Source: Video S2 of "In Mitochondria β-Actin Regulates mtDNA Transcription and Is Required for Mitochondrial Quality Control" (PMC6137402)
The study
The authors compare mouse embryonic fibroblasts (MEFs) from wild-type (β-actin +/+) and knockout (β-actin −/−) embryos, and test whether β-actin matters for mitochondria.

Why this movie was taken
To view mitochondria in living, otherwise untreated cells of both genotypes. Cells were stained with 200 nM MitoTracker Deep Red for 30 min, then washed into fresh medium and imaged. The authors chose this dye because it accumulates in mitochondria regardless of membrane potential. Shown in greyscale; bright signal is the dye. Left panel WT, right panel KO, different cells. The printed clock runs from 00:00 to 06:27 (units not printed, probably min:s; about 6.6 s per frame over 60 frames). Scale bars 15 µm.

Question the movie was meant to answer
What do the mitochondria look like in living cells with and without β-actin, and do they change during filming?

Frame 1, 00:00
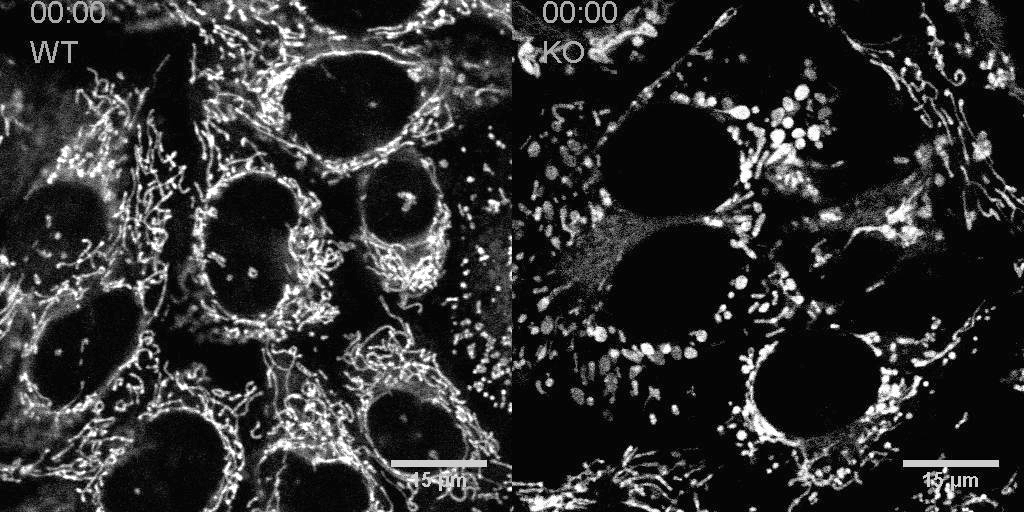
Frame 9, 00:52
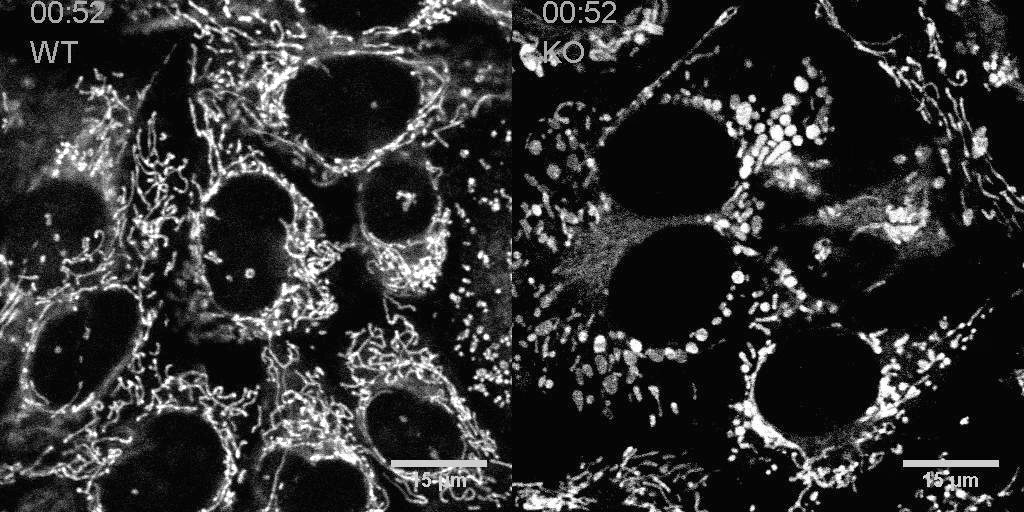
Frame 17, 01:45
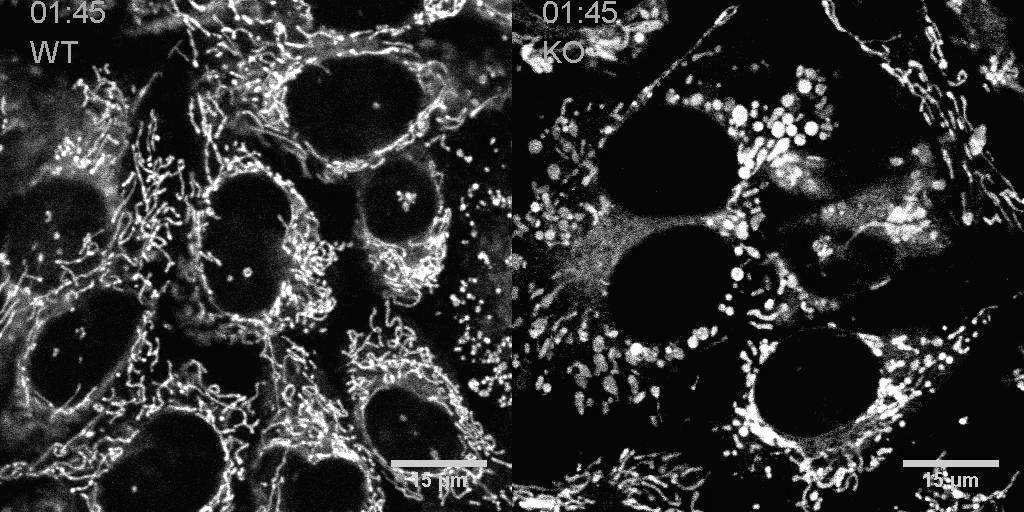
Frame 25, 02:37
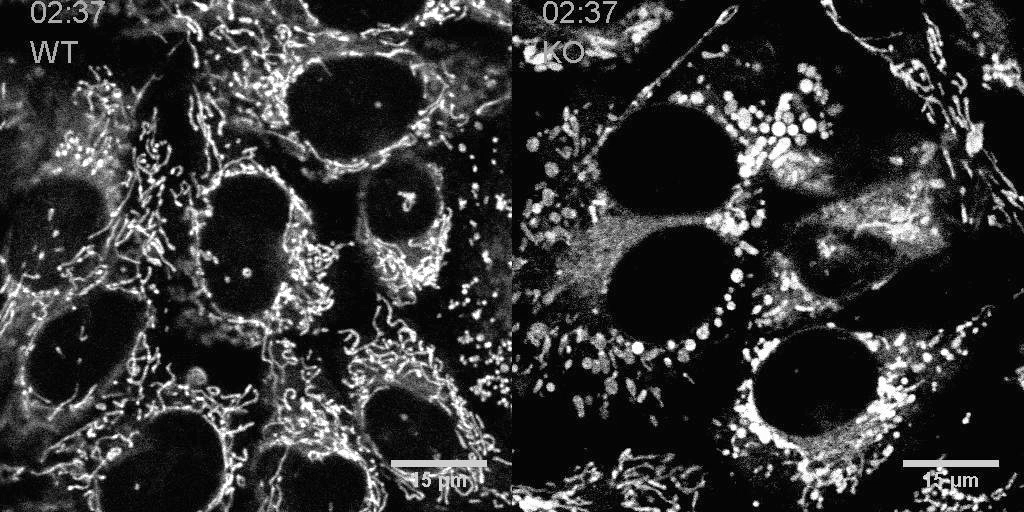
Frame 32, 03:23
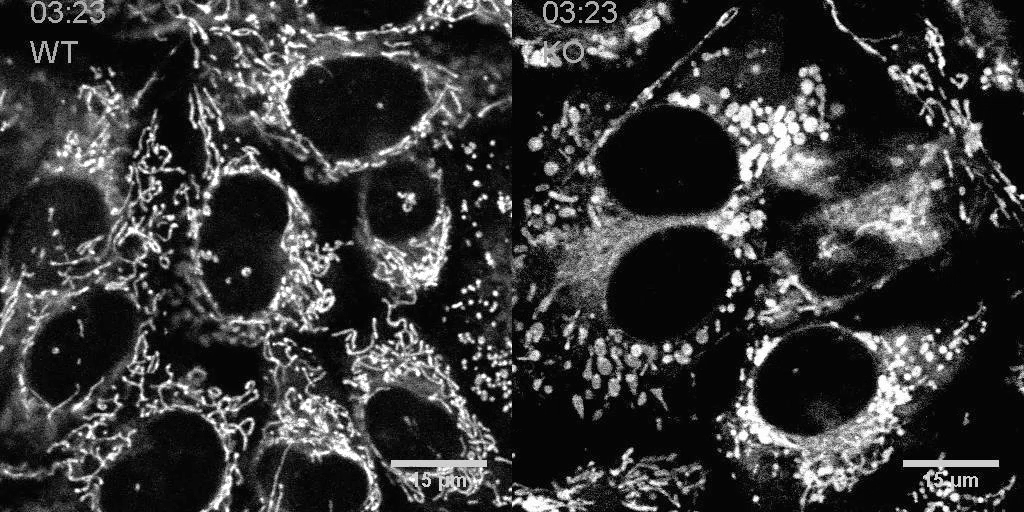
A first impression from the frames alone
A second knockout cell moves toward the central cytoplasm's swollen state during filming. Seen: this cell starts with tubules and short elongated bodies, including a tubule in the extension. Over the movie its cytoplasm becomes hazy, a bright band forms around the nucleus, and many mitochondria between nucleus and extension become separate round or plump bodies. Inference: the cells may be at different points on one path, with the central cytoplasm farthest along before filming. That would make the contrast between genotypes partly one of susceptibility or timing rather than a fixed morphology. Notes cover pieces of this cell but do not treat it as a second, live example of the same transition.

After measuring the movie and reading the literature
Untreated knockout cells' mitochondria change during filming
In 5 of 7 measured cells lacking β-actin, and 0 of 8 normal cells, dye haze outside the mitochondria at least doubled in six minutes of filming, and in one part of one knockout cell the tubules became round.

What is untested comes first. There is no light-dose series, unlit control or second untreated field, so the cause of this change and its link to genotype cannot be settled from these files.

What is seen: the lower knockout cell changes during filming. Its cytoplasm starts dark and becomes about fivefold brighter by four minutes, then partly clears; clipping inflates the ratio. A thin line along its nuclear envelope rises from near background to about 100 grey levels at a constant radius. Defocus would not make that line; dye moving from mitochondria to ER and envelope would, though no marker proves it. In the extension a tubule shortens and gives way to plump bodies, and aspect ratio falls from 2.7 to 1.85, which added haze or blur does not imitate. Two other regions of the same cell do not round, so the first reader's description is right for haze and local for shape.

The haze is not limited to two cells. It at least doubles in 5 of 7 measurable knockout cells and 0 of 8 wild-type cells. This is not a clean split: wild-type cells start hazier, and 3 of 8 gain more than 10 grey levels late in the movie. Tiles matched for starting haze still favour the knockout, but there is one field per genotype, separately acquired.

Light acting on the dye is my preferred explanation. A related MitoTracker under illumination gives brightening, reticular background, swelling and rounding in that order, and laser exposure reshapes mitochondria in dye-loaded fibroblasts. Knockout half-rise falls at frame 29 here and 32 in the MPP+ movie despite a 2.3-fold difference in interval; peaks do not agree (38 v 64), so this is a hint only.

The inference of one path is weak. No cell is followed to the central cytoplasm's state, and aspect ratio there does not change. A baseline difference is also real: knockout mitochondria differ at frame 1, in the live snapshot Figure S1D, and in fixed cells of Figure 3E,G. Filming can therefore add to the contrast but not account for all of it.

The authors treat Video S2 as a standing swollen morphology and report gradual rounding only with MPP+. Dye photodamage is well known; only dependence on β-actin would be new. The test is both genotypes at matched settings and several doses, unlit snapshots, and a genetically encoded mitochondrial marker.

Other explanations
1. Spontaneous KO instability or delayed stress from washing and dye (about 0.15). For: lower potential and stress sensitivity. Against: change within minutes after a stated 2 h rest. Not separable from light without an unlit control.
2. Focus, cell thickening or retraction (about 0.12 as main cause). For: detail falls in both panels, haze partly reverses. Against: sharp envelope line at fixed radius, no panel drift, blur does not mimic rounding.
3. Display gain or clipping (about 0.03 as main cause). Against: onset, peak and end differ by cell. Clipping inflates ratios.
4. MPP+ or mislabelled treatment (about 0.05). Against: the legend names no drug.
5. Fixed genotype morphology only: not enough for this field, since haze changes during filming. But a baseline difference is real: frame 1, live snapshot Figure S1D and fixed, unfilmed KO cells in Figure 3E,G have enlarged mitochondria. This limits how much of the published contrast filming can explain.

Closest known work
Nearest: PMC8161535 (passages opened): commercial MitoTrackers under light give brightening, reticular background, swelling, rounding (MTR, COS-7); MTDR kills illuminated HeLa cells. Same sequence; different cells, microscope, no actin genotype. Left as new: only a possible link to β-actin loss, untested.
PMC11853634 (passages opened): laser exposure of red dyes gives a reversible pearl-necklace shape in fibroblasts, irrespective of genetic background. Same warning; different shape.
PMC10691360 (passages opened): chlorin-e6 photo-oxidation shortens and swells HeLa mitochondria unevenly. Different sensitizer.
PMC5762872 (passages opened): uncoupled MEF mitochondria become spheroids within minutes, also without Drp1. Cause is CCCP.
PMC6137402: source, opened.
No paper found on β-actin loss and mitochondrial light sensitivity (searches).

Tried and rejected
Hessian anisotropy: little contrast, 0.52 to 0.48 in the extension. The 20th-percentile haze measure failed through display clipping; replaced by masked mean. Threshold nuclear segmentation failed in most frames; radial edge for the lower nucleus (61 to 57 px) is confounded by rim haze. Aspect ratio misses the visibly round bodies of the central cytoplasm (2.2-2.4 throughout at threshold 18), probably because touching bodies merge, so no common scale from lower to central cell could be built. S3 shape trends noisy. The earlier tile count (71% v 9%) is kept only as support: tiles are not independent and the doubling test favours dark KO cytoplasm, so a check counts cells and absolute rise too. One KO edge region had too few pixels and was dropped.

